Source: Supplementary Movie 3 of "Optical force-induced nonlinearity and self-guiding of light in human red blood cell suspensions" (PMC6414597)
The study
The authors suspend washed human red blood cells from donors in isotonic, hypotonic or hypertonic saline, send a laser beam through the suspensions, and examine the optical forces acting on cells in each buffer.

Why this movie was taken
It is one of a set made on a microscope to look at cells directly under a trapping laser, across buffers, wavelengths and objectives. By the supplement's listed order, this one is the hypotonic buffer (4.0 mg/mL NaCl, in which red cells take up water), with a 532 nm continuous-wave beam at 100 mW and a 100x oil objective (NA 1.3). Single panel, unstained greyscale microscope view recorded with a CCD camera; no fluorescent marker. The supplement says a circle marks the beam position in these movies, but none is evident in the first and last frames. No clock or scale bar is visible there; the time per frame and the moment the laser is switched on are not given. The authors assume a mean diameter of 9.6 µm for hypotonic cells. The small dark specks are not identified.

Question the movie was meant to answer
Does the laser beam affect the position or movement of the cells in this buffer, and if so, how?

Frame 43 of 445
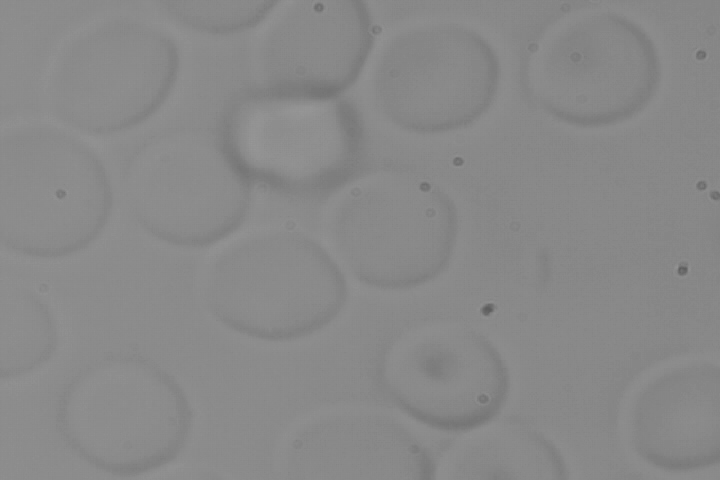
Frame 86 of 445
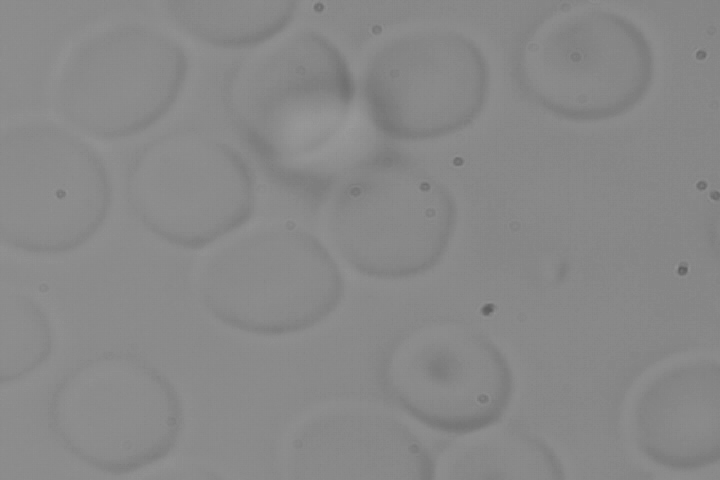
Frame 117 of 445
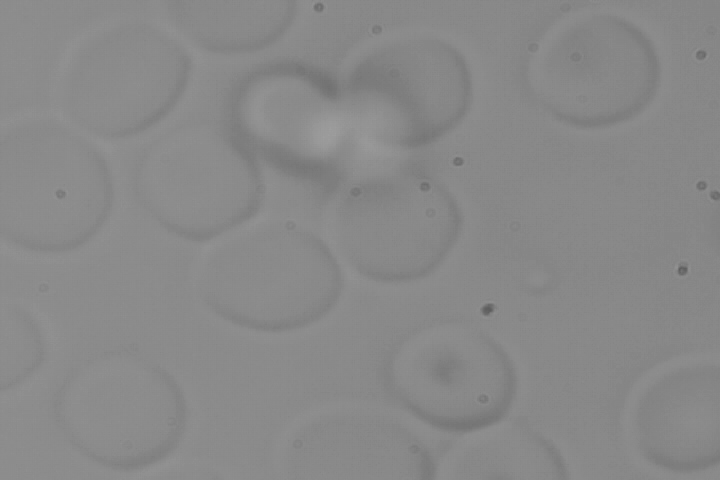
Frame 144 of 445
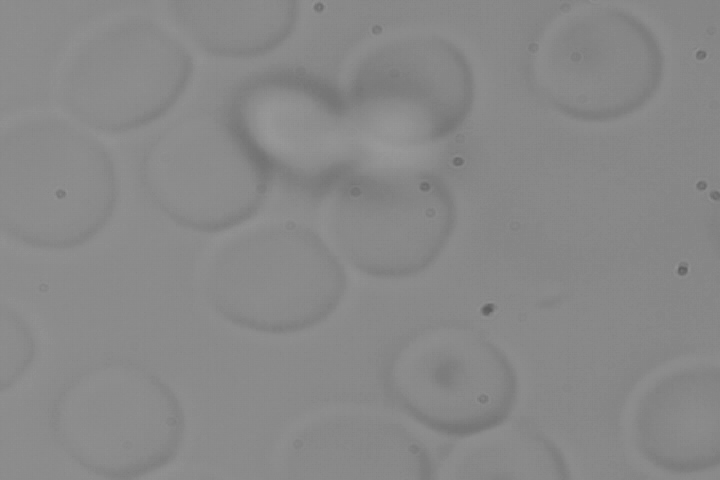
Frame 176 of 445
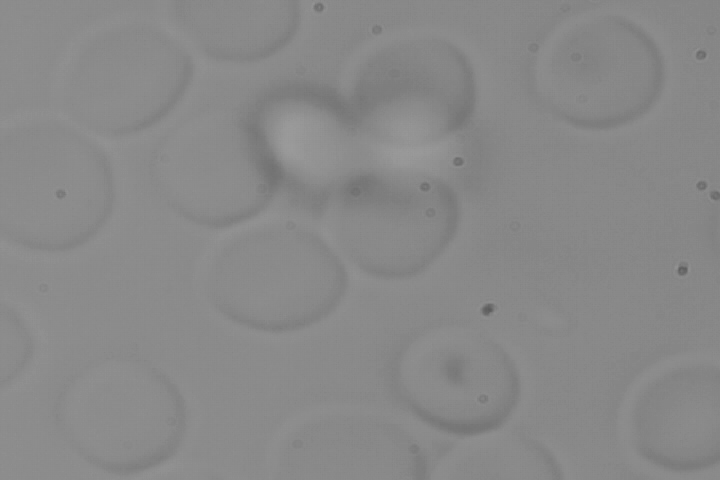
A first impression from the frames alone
Cells enter from different sides but leave on the same side, forming an overlapping chain. Seen: newcomers arrive from above, left and upper right, yet all three earlier occupants move out toward the right or lower right. By frames 422-445 the group forms a bent, overlapping row from the turning spot through the left, lower-right and second cells to the first. The left cell leaves partly toward the side from which the third cell came, so simple replacement by a shove explains it poorly. Inference: a slightly tilted beam, an off-axis scattering push, steady flow at another depth, or light redirected by cells already past the focus could set one exit direction. The paths are not identical: the first cell goes more directly right and the second more downward.

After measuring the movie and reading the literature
Red cells leave a green trap one way
In this movie all three swollen red blood cells that leave a green laser spot drift to the right or lower right although they and their replacements arrive from different sides; one other movie shows the same side and another does not, so a lopsided beam or chamber is the likeliest, but untested, cause.

The tests that would establish a cause, tilting the beam, imaging from the side and trapping isolated cells, cannot be run on these files. What follows is a checked observation with an inferred cause.

In this movie, 3 of 3 cells that leave the green spot go right or lower right. Four cells can be followed through it: the first occupant, one from above, one from the left and one from the upper right. The three leavers head 13, 33 and 38 degrees below rightward at 0.66-0.79 px per frame; the last track is short and overlapped. Dust is fixed and outside cells barely move rightward. A free particle on the exit side goes down and slightly left. The first reader's chain is plainly there.

The result repeats in part. In Movie 4, with shrunken cells but the same sensor dust and apparently the same spot, 2 of 4 occupants were tracked out, at about 39 and 23 degrees, one with uncertain identity; one was lost and one only starts. Movie 2 speaks against a general rule: its spot is elsewhere and its one usable exit goes nearly straight down. In Movie 6, same buffer at 960 nm, two cells stay at the spot and none leaves, though that recording differs in more than wavelength.

Leaving itself is explained by the paper: 532 nm light attracts cells but cannot stably hold one because of its forward push, and cells cluster at high NA. The passages, supplement, Fig. 3 and Fig. S4 that I saw give no exit side or chain. A fixed asymmetry of beam or chamber, acting on cells past the focus, best fits Movies 3 and 4; I put it near 50%. A straight tilted path alone is probably too weak, given sideways travel of roughly 14-17 micrometres for the first cell, but depth is uncalibrated.

Pushing is not dismissed. All three exits begin with a newcomer overlapping the occupant, and the first two leavers keep near one-cell spacing. Yet newcomer headings differ from exits by 76 to 137 degrees, so a push along the newcomer's path does not set the direction; contact geometry might. Steady flow is disfavoured since the first cell nearly stops after frame 345. Convection and redirected light remain possible.

Seen: a common exit side in one movie, partly repeated in one, absent in another. Untested: why. This is most likely an ordinary setup asymmetry acting on a known trapping instability.

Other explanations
1. Contact pushing along a queue (20%). For: all 3 exits begin with a newcomer overlapping the occupant; near-constant first-second spacing while both move; around f100-110 the second cell lies left of the first, so contact could push right. Against: newcomer headings 76-137 deg off the exits.
2. Escape into free space (10%). For: empty area to the right in Movies 3 and 4. Against: leavers are defocused and pass over in-focus neighbours.
3. Light redirected by cells past the focus (8%). For: bright, lens-like row. Against: the first exit needs no earlier cell; light path unseen.
4. Heat-driven convection (6%). For: inflow, rise and outflow are known round an absorbing cluster. Against: radial; the free particle moves down-left.
5. Steady flow at another depth (4%). Against: the first cell nearly stops after f345 while still blurred. Particle depth unknown, so not excluded.
6. Chance (2%).

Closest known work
Nearest: PMC6414597 (source, passages opened): same unstable 532 nm trap and clustering. Left as new: only the common exit side and overlapping row in Movies 3 and 4.
PMC9391334 (passages opened): 532 nm light draws in sheep red cells and pushes them forward; bulk waveguide, no single-cell exits.
PMC9867239 (passages opened): modelled red-cell trap has negligible axial stiffness near focus without cell weight and favours edge-on cells; no common exit side in passages read.
PMC11806509 (passages opened): transverse scattering force off the focal plane gives off-axis wells for nanoparticles.
PMC7644619 (passages opened): heat-driven flow round an absorbing cluster, radial.
PMC9464242 (abstract opening only): trapped gold particles redirect light to particles outside the focus.

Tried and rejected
Gain-2 sheets saturated. Camera or whole-layer drift: rejected. Particle tracking after about f202 jumped and was discarded. Movie 2: of three attempted tracks one jumped and one hardly moved; only the downward one was kept; my earlier by-eye reading "lower right" is withdrawn as a repeat. Movie 4's first occupant could not be followed. Whether neighbours on the exit side are drawn in less: the lower-right cell moved 0 px to the spot over f20-190, but the later upper-right newcomer moved only 4 px and the lower-left 12 px, so this does not discriminate. Movies 6 and 9 each hold 296 near-identical frame pairs, so speeds were not compared. The listed NA order of Movies 9-10 looks doubtful against cell size, so they were not used to test NA.

